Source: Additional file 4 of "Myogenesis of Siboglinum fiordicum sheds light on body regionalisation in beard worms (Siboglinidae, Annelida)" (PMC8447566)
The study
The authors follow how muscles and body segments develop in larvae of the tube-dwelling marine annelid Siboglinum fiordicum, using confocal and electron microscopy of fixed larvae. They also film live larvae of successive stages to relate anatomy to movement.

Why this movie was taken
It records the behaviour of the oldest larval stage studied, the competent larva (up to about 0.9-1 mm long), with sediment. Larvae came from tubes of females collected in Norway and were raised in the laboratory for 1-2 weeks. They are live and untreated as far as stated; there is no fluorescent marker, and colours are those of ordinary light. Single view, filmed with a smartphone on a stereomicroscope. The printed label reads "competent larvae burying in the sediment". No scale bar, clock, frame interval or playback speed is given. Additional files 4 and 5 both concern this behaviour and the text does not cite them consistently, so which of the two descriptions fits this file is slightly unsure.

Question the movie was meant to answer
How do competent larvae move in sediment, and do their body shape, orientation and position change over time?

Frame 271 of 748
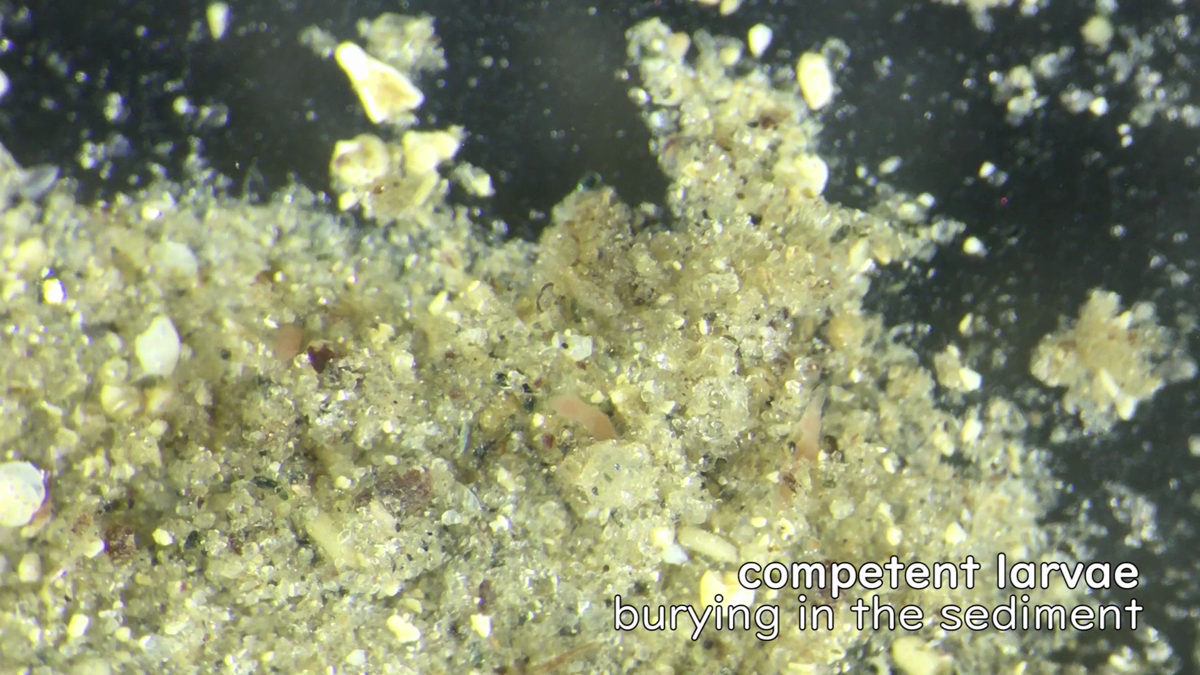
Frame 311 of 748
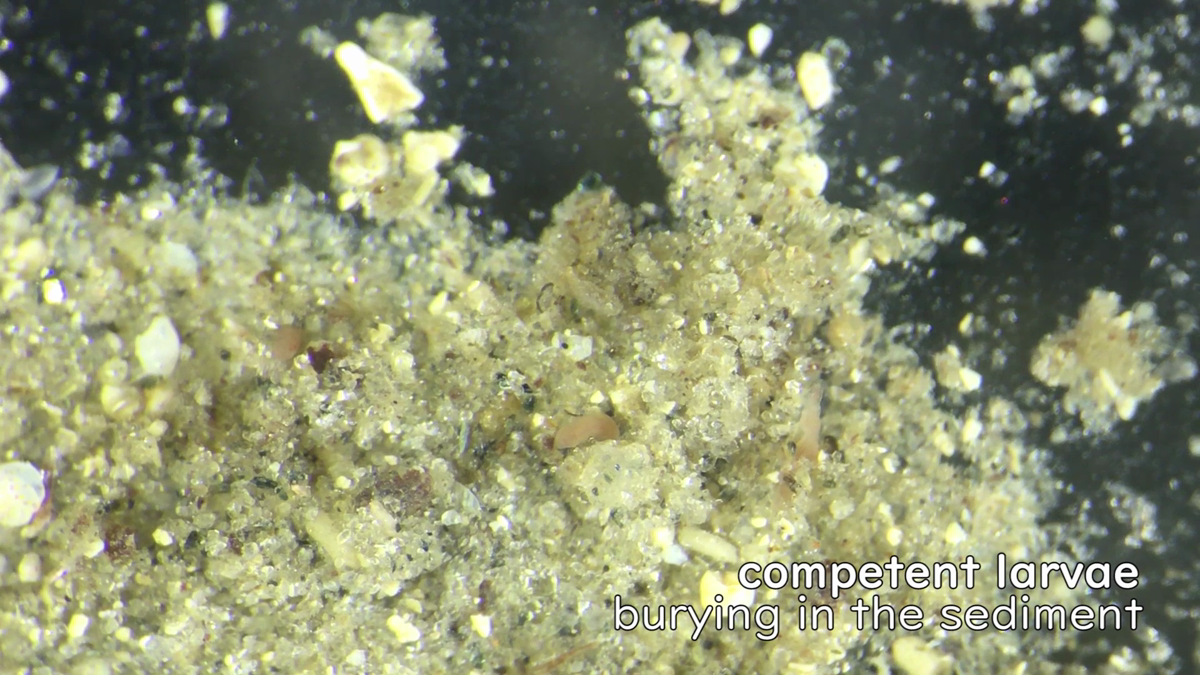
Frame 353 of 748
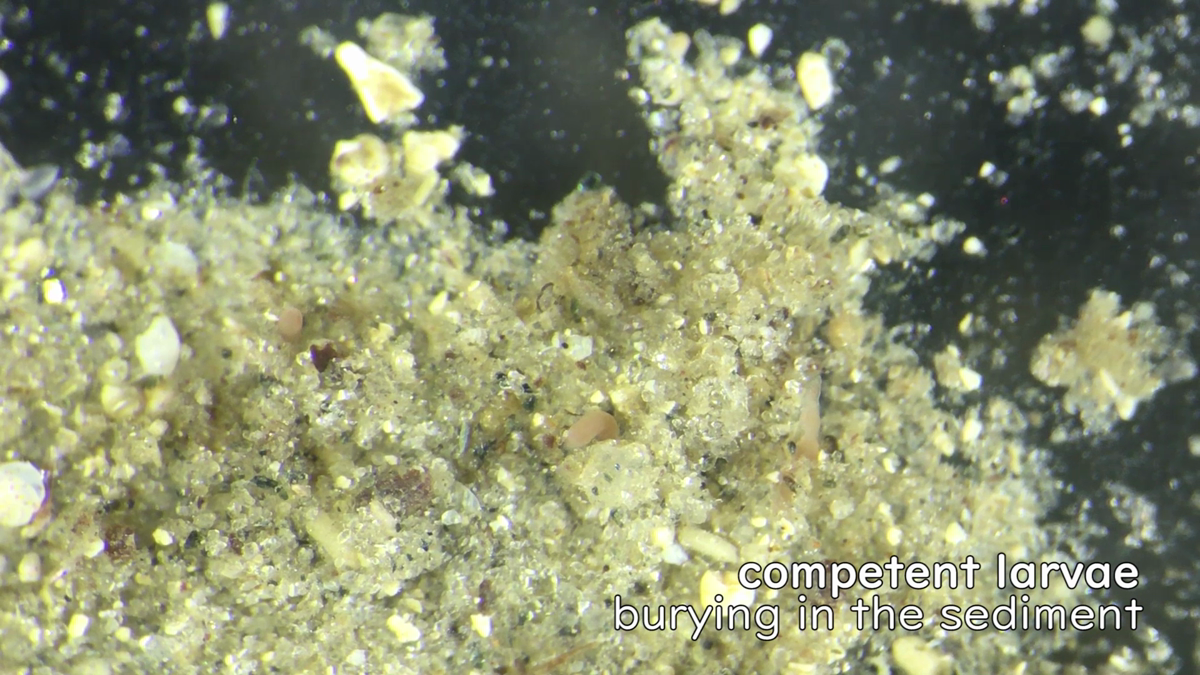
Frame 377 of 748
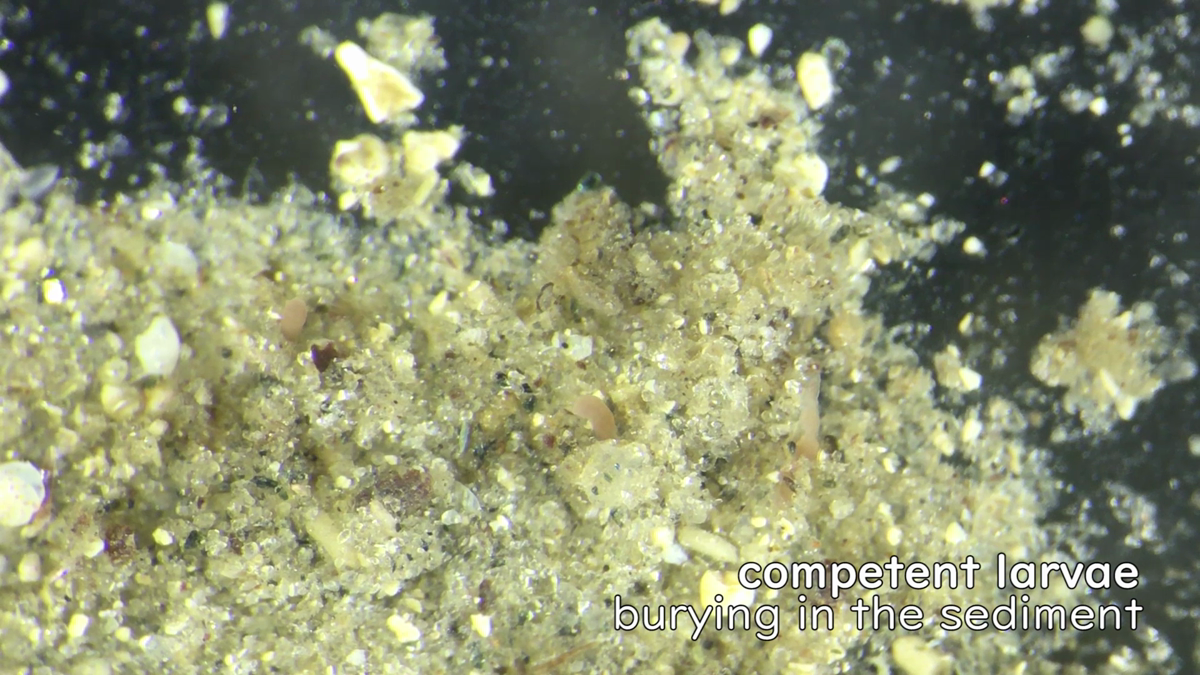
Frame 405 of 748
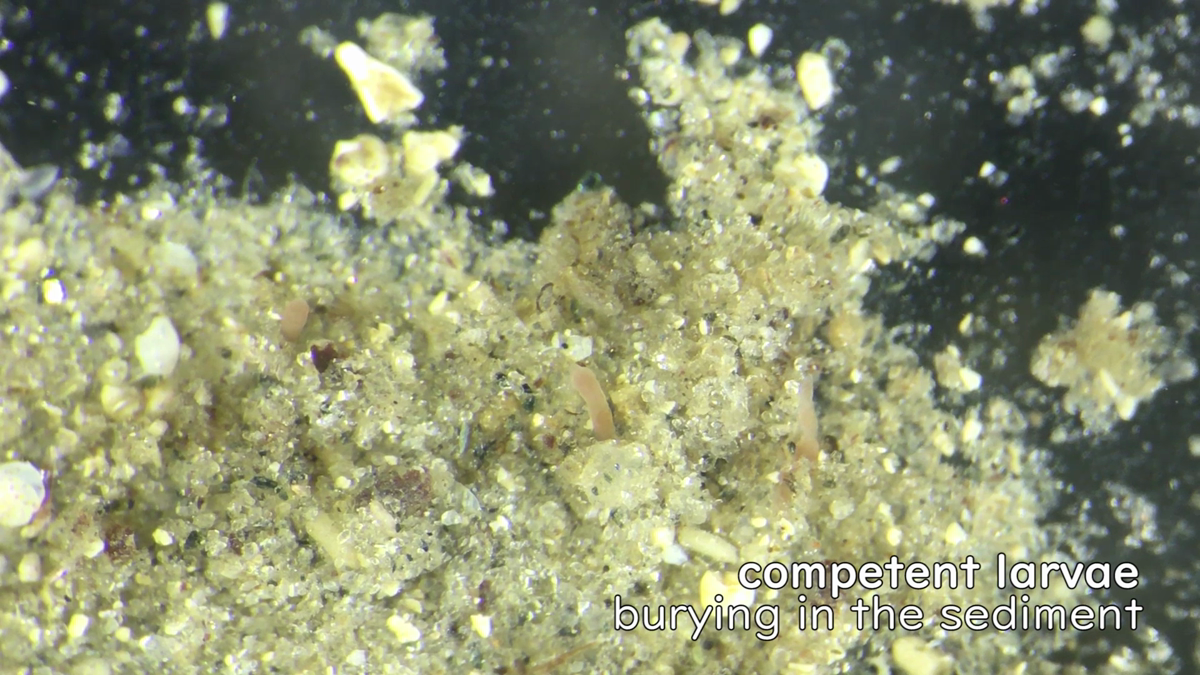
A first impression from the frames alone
The same bend, gather, unfold, straighten sequence occurs twice and to the same side. Seen: from an extended column the free end swings toward the left larva (259-278; 559-585). It then draws into a plump bean (297-353; 597-634), unfolds to a crescent with a pale tip (377; 671) and straightens (390-405; 690-721). Both runs take roughly 125-160 frames and keep the same side and order. Inference: a recurring motor programme, possibly the exposed half of a head-down burrowing effort. The background describes burying but no ordered cycle. Caution: there are two cycles in one animal, and the clump may dictate the side.

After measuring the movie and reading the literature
Half-buried worm larva bends and shortens repeatedly
In one half-buried beard-worm larva, two of three filmed bouts swing left, shorten and straighten in much the same order, but the first bout bends right and runs differently, so the film shows repeated variable bending rather than a fixed one-sided routine.

What could not be tested comes first: one larva, three bouts, no clock, no clump-free control and no view of the buried end. Cause and function stay open.

Three competent larvae stand half-buried in sand. The central one holds its base at the edge of a clump and moves its free end. The first reader saw it swing left, gather, unfold and straighten, twice.

Both bouts are there. From a lean of about 20 degrees left, the tip swings nearly 90 degrees left, the exposed body shortens from about 70 px to 32 px (frames 259-405) or 41 px (557-700), and it re-extends to 80 px or more. Each takes about 145 frames. Frame matching confirms a shared order: Spearman 0.88, 8 reversals in 65 steps, and a better fit forward (2.72) than reversed (3.89). Recovery differs: one rises through a ball-like stub, the other as a crescent. The scene is steady and no footage is repeated.

The inference of a one-sided programme fails on a bout outside the chosen interval. From frame 97 the same larva throws its tip right within about 12 frames, curls toward the viewer as a stub, and re-extends by about 200. A window measurement agrees, moving from -14 to +16 px and back, though its mask takes in some shadow and the measure is unreliable for strong bends. So 2 of 3 bouts go left and 1 of 3 goes right, beside the same unmoved clump. The clump may bias the side but cannot fix it alone.

In the other movies the full sequence appears in 0 of 3. Shortening and re-extension appear in 2 of 3, with bending in a different order. The younger larva bends sideways repeatedly.

A loose rhythm is possible, but rests on two intervals, one ending in a minimum judged by eye. Burial progress is not shown: extended chord runs 72.5, 80.5, 70, about 85-89 px. The drop from 80.5 to 70 occurs between bouts and might be sinking, contraction or tilt. Near frames 557-570 all three larvae move at about the same time, so a shared disturbance is not excluded for that bout.

The paper already says that competent larvae burrow head down, bending and rotating the posterior end, with longitudinal muscles bending the body in various directions. Figures 4 and 5 show muscles, not behaviour. Searches found no timed cycle in siboglinid larvae; Bakke's older papers were not read. The nearest measured analogue opened is beetle-larva burrowing.

Verdict: correctly described movements, two selected from three; the fixed programme is not supported, and the behaviour is what the movie was made to show.

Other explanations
Not mutually exclusive where stated.
1. Fixed ordered programme with a fixed side (about 5%). For: 2 of 3 bouts, about 145 frames each, ordered match. Against: 1 of 3 bouts is rightward, faster and ordered differently; recoveries differ; order differs in files 5 and 6.
2. Loose rhythm of shortening with variable side (about 20%, compatible with the best explanation). Minimum lengths near 361 and about 623 are measured; the first, about 110-130, lies under the overlay and is judged by eye. Two intervals (about 240 and 260 frames) in one animal, no clock.
3. Clump or hollow biases the side (about 30% as contributor). For: base at the clump edge. Against as sole cause: same unmoved clump, opposite side in bout 1. No clump-free control.
4. Exposed half of an effective burrowing stroke: untested, the buried end is hidden. Extended chord is 72.5, then 80.5, falling to 70, then about 85-89 px. The fall from 80.5 to 70 near frames 475-491 happens between bouts, and could be sinking, contraction or tilt. No net decrease over the file.
5. Shared disturbance: movement peaks of the three larvae mostly do not coincide by eye; not tested statistically. The peaks near 557-570 do roughly coincide in all three, so it is not excluded for that bout.
6. Editing loop or camera movement: excluded.
Which end is exposed in this larva is not resolved; file 5's title says anterior down.

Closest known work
Nearest: PMC8447566 (opened, source): same larvae and movie; bending and rotating posterior, bending in various directions. Left as new: only a description of three bouts in one larva.
PMC8285476 (opened, passages): beetle larvae burrow by repeated flexing and rotation in hard soil; similar idea, different animal, measured.
PMC9613708 (opened): competent S. fiordicum in mud, fine structure, no behaviour.
PMC9613577 (opened, passages): keeping adult S. fiordicum.
PMC9923007, PMC10567378 (abstracts only, not opened): burrowing mechanics in general and in Urechis.
Bakke's papers on S. fiordicum, cited by the source for development and burrowing, did not turn up in the searches and were not read.

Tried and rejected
Editing loop, drift, clump motion. Fixed side: contradicted by 1 of 3 bouts. Net burial in the clip: no net decrease, depth not measured. Automatic length in file 6 failed on yellow sand. A window measure of bend side worked only for an upright body. A check failed on a library argument.

